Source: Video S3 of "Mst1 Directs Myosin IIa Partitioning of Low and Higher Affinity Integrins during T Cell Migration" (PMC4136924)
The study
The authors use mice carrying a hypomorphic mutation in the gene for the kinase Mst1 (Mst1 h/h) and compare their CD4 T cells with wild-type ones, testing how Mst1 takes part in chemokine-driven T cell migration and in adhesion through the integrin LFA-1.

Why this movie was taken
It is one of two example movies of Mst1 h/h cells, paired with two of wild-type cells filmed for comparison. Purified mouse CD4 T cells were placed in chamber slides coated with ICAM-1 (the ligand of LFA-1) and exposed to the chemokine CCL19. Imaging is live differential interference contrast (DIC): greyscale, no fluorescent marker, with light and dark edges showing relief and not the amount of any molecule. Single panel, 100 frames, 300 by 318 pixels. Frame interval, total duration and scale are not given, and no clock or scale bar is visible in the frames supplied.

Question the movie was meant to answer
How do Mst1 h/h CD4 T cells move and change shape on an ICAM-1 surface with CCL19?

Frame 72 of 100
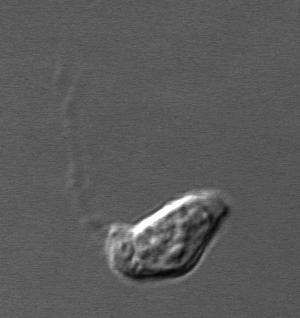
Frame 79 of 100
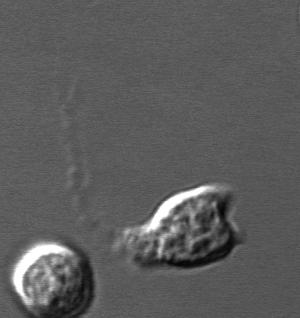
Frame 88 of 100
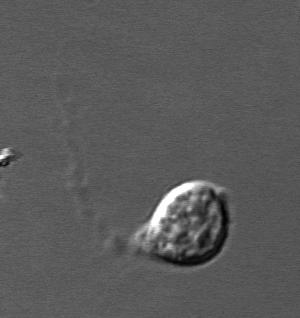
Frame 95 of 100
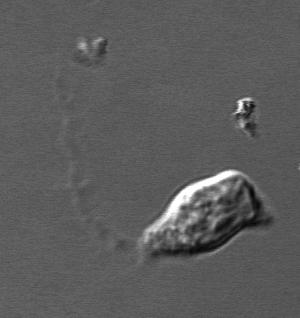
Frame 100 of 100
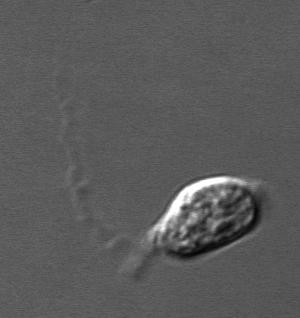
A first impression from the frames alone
The late rear sheet grows along a thread that appears to point back to an old pinned front corner. Seen: from about frame 95 a thin, low-relief sheet lengthens and widens outward from the rear along a fine thread, while the body moves the other way. By eye, the thread's line projects close to where the former front corner stayed sharp and pinned in frames 60-63. The notes treat the corner as released by 66 and do not link it to the thread. Inference: the corner may have left a very thin tether that the rear later inherited and used as a rail. A failed front attachment would then become a rear attachment and site of membrane spreading. Slack membrane flowing along the tether, or actin pushing during weakened polarity, could each make the sheet. It points across the drift of loose particles, so simple sweeping by flow is unlikely.

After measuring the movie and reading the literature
A crawling T cell briefly re-extends its rear
In one cell, once, a crawling mouse T cell pushed a thin sheet out of its back beside a short fibre it had left on the surface, and that fibre ends roughly 20 pixels short of the old front corner it was thought to lead to.

One cell, one event. No actin, membrane or adhesion label exists for it, so what drives the sheet is untested, and the one test of guidance available, alignment with the thread, came out against it.

A crawling T cell normally pushes at the front and peels off at the back, leaving thin retraction fibres. The first reader saw a late rear sheet and proposed that it ran along a tether from a front corner pinned at frames 60-63.

The sheet is real. Along its axis it grows from 9 to 35 px between frames 93 and 98, then levels off while it widens; along a shallower line it is still creeping at frame 100. The trail is static, so this is not drift. The body moves away only at first: by frames 96-100 its interior is nearly still and the front has fallen back slightly.

The thread is also real, but there are two, well above blank background in windows from frame 82. The one nearest the sheet misses the corner by 16-19 px and ends near (118,276). That point lay 13-20 px inside the cell at frames 60 and 63, and sat at the rim from 66 to 75. The fibre thus comes from the same lower-left margin after the corner had pulled in, not from its pinned site. The corner line gives nothing above the blank maximum; a thread of 2 grey levels would have been detected, a fainter one not. The by-eye match probably arose because the sheet, tilted 42-49 degrees against the fibre's 26, itself points roughly at the corner.

Rear fibres appear in 3 of 3 other DIC movies. A comparable sheet appears in 0 of 3, on sampled frames; wild-type S1 has smaller webs, one of which also moved backward by 12-23 px in a single step. No genotype effect can be claimed.

The best account is a rear re-protrusion beside retraction fibres while the front stalls (inference). Guidance by the fibre is possible but less likely than an unguided rear lamellipodium; passive membrane flow remains open.

The paper reports long uropods and multipolar cells; Figs 3 and 4 and the passages read do not show this event. The nearest work opened is respreading along retraction fibres in dividing cells; LFA-1-bearing rear extensions are known in T cells on ICAM-1. What is left as new is a single unlabelled example. Actin and interference-reflection imaging, with counts of rear sheets near and away from fibres in both genotypes, would decide.

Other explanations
1. Passive flow of slack membrane or cytoplasm into a fibre web, 20%. For: wild-type S1 shows webs on rear fibres, one of which moved backward 12-23 px in one frame step. Against: steady growth over 4 frames in S3 and a width far beyond one fibre. Not separable from protrusion without an actin label.
2. The reader's tether from the frame 60-63 corner used as a rail, about 4%. For: the sheet's edges project to x about 110-127 at y=298 in frames 96-98, near the corner; B comes from the same lower-left margin after the corner pulled in. Against: B misses by 16-19 px and ends short; nothing above blank level on the corner line, limit about 2 grey levels.
3. Focus change, debris or drift, 1-2%. Trail static; debris crosses the rear at frame 90, before growth.
4. Other or undetermined, about 5%.

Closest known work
Nearest, PMC7614879 (opened, passages): daughter cells respread along retraction fibres into the mother's footprint. Same principle; differs in being post-mitotic epithelial cells, with guidance established there and not here.
PMC2994845 (opened, passages): calpain-blocked T cells on ICAM-1 grow thin LFA-1-bearing extensions from the back that later rupture. Same ligand and rear fibres; no regrowth in the passages read.
PMC4136924 (source, opened, part read): multipolar Mst1 h/h cells with poor uropod detachment; no rear sheet described.
PMC3914813 (opened, passages): model of transient lamellipodia; covers the unguided rear protrusion.
PMC2928276 (abstract only, not opened): T cells with multiple lamellipodia and no uropod after TCR or Rac activation.
Left as new: one unlabelled example of a rear sheet beside a fibre in a crawling T cell; the guidance part is unproved.

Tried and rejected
Corner tether: line fits, direction fan and explicit corner line, with a synthetic thread for the limit. B as a rail under the sheet: angles disagree. Drift: rejected. Patch-based sheet axis (-4 to 18 degrees in frames 96-100) was contaminated by the bead and body edge; it disagrees with the tensor and edge fits and is not used. A looser length threshold of 4 gives 32-41 px already in frames 86-88 and cannot separate sheet from thread, so threshold 6 and a check are used. Masks merge with floating cells in frames 57, 58, 59, 61 and 62, which were not used for rim positions. No measurement of genotype effect was possible.

